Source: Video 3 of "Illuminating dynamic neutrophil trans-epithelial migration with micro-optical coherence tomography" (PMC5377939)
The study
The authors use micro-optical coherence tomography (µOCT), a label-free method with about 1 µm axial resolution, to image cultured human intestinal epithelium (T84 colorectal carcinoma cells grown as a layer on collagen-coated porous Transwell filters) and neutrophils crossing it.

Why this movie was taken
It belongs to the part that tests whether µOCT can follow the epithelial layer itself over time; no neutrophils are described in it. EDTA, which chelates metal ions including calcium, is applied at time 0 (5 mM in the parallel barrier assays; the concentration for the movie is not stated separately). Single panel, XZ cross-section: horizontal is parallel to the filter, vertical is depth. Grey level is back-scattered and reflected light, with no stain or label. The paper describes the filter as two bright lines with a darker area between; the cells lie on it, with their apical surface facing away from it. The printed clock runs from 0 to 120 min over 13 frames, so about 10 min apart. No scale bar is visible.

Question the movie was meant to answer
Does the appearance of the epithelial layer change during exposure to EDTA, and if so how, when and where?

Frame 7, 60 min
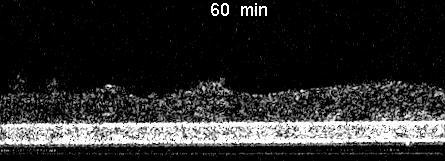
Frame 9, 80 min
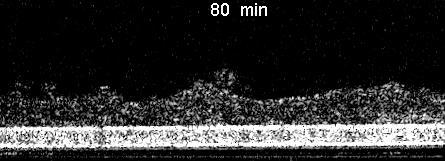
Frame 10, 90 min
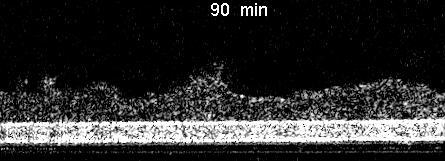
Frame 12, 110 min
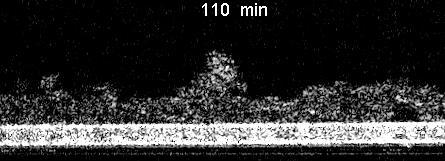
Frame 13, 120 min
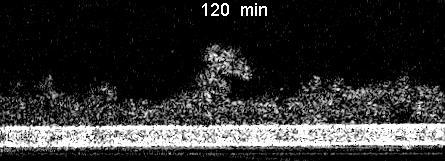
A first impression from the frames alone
Cell-like mass emerges late from a site that was already raised and carried loose material before EDTA could act. Seen: the mound and loose material are present at 0 min. A rounded body sits above the shoulder at 80 min, only a wisp at 90, and a dense mass merged with the mound stands at 100-120 min, about twice the mound's original height at the end. Known: calcium chelation weakens cadherin contacts, and crowded epithelia extrude cells. Inference: a crowded or multilayered focus may be the weak point where adhesion fails first, so release would be predicted by starting topography. A mucus-trapped clump arriving from outside the plane is the main alternative.

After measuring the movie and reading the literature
Gut cell layer heaps up late in EDTA
After more than an hour in a calcium-removing solution, one spot in a cultured gut cell layer grows a tall heap; a before-and-after volume shows seven such heaps, six attached to the layer, and starting height is at most a weak, threshold-dependent guide to where they form.

Two tests that matter most cannot be run here: an EDTA-free time lapse without neutrophils, and any label showing that the mass is made of cells. Cause and mechanism are therefore inference.

Epithelial sheets hold together through calcium-dependent junctions. In Video 3 the central mound, already raised at 0 min, keeps a peak of 40-45 px until 70 min, then reaches 56, 58, 71, 74 and 81 px from 80 to 120 min, ending as a dense, hooked mass. Background, filter saturation and the profile outside the mound argue against display change and gross drift, although the 0-min plane may be offset. This is one mass in one movie, and the body at 80 min cannot be tied to the later mass. Surface change elsewhere also rises from 80 min, so the mound is probably part of a wider loosening; a small plane shift could contribute.

Video 2 gives one field before and two hours after EDTA. Registered height maps contain no mass above 50 px before and seven after; very thin ground grows from 0.5% to 5.4%. In three dimensions 6 of 7 masses are joined to the layer (5 of 7 at the strictest threshold), and 5 of 7 overhang it. A mass can thus look free in one section and be attached in the next. That favours epithelium heaping in place, but 1 of 7 is detached, so a drifting piece remains possible in Video 3.

Does starting topography choose the site? In favour: seven sites gaining over 20 px rank high for starting height (0.66, p 0.04; 3 of 7 in the top 15%) and loose material (0.72, p 0.024), and 12 of 18 starting protrusions have gain above 15 px nearby (5.5 expected). Against: at 15 px, 17 sites show no effect; starting height is unrelated to height change; only 3 of 18 protrusions clearly outgrow their own starting bump; and with prior bumps discounted loose material predicts nothing, while the height effect depends on threshold. An equally high ridge in Video 3 made no comparable mass. The rule is at best a weak bias in one specimen; registration is imperfect, so a modest effect could also be missed.

The paper reports thickness deviation and dissociation and shows a similar rise in Fig. 2, but not masses, timing or sites. Its Supplementary Fig. 1 shows barrier loss at 24 h only. Calcium depletion is known to form contractile actin rings in T84 and contraction can detach MDCK layers. Heaping is an expected kind of outcome, so interest is modest.

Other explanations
(1) Starting topography picks the site (first reader), as more than a weak bias: about 15%. FOR: 7 sites gaining over 20 px have mean starting-height rank 0.66 (p 0.04), 3 of 7 in the top 15%, and protrusion rank 0.72 (p 0.024). Starting block height correlates with final 95th-percentile height (rho 0.46-0.53). Gain over 20 px covers 5.3% of the highest 15% of ground against 2.3% of the rest. Of 18 starting protrusions, 12 end with gain above 15 px nearby (5.5 expected, p 0.004) and 6 above 20 px (2.9 expected, p 0.06). AGAINST: much of that is persistence, because gain is counted from the broad base; only 3 of 18 end more than 8 px above their own starting bump. At gain above 15 px (17 sites) ranks are 0.50 (p 0.53) and 0.52 (p 0.40). Starting block height does not correlate with height change (rho -0.005 to 0.06, p 0.41-0.89). Requiring material above any prior bump gives protrusion ranks 0.40-0.56 (p 0.33-0.96), while height ranks swing 0.49-0.78 (p 0.017-0.56) with threshold. No correction for multiple thresholds; one specimen. (2) Clump drifting in from another plane: about 20% for the Video 3 mass. For: body, then wisp, then hook; 1 of 7 Video 2 masses is detached. Against: peak stays at x 212-216 in frames 10-13 and merges with a broadening base; 6 of 7 Video 2 masses are attached. (3) Single-cell crowding extrusion: about 5%; the mass is too large. (4) Display, drift or plane-slip artefact: about 5%. (5) Neutrophils: about 1%; none described.

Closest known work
Nearest: PMC5377939 (opened), the source: same data, reports roughening, thickness deviation and dissociation, and pictures the rise in Fig. 2. Left as new: timing in one movie, 0 to 7 masses with 6 of 7 attached in one volume, and a mostly negative test of starting topography. PMC1444913 (opened, passages): calcium depletion in intestinal lines including T84 gives contractile F-actin rings and junction internalisation within 1 h; no heaps or depth imaging. PMC3930842 (opened, passages): EGTA on Caco-2, barrier loss and junction staining; no topography found in passages read. PMC6398478 (opened, passages): MDCK layers detach by contractile stress, enhanced by curvature; no chelator test. PMC13768340 (opened, passages): MDCK multilayers start at scattered sites and depend on density; no chelation found. PMC4337653 and PMC10112887 (search abstracts only): crowding- or defect-linked extrusion. No paper found in these searches tests whether starting height predicts heaping under EDTA.

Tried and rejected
Locating the Video 3 section inside the Video 2 volume: best joint fit (0.66 and 0.87) barely beat competing fits and did not look right, so they are treated as unmatched. Whether they share a specimen is unknown. Connected-height maps failed in the dim corner, so highest-scatterer maps were used; these fill voids under overhangs. Absolute-height thresholds favour high sites by construction, so gain-based tests with shift randomisation replaced them. One global shift was used though local shifts vary by several px or more (block fits 0.22-0.70), which would blur a real site effect. Control for the ranking test: after-EDTA protrusions rank 0.58 on starting protrusions (42, p 0.026), only a weak positive, so a modest true effect could be missed. Videos 1 and 4 rejected as controls.

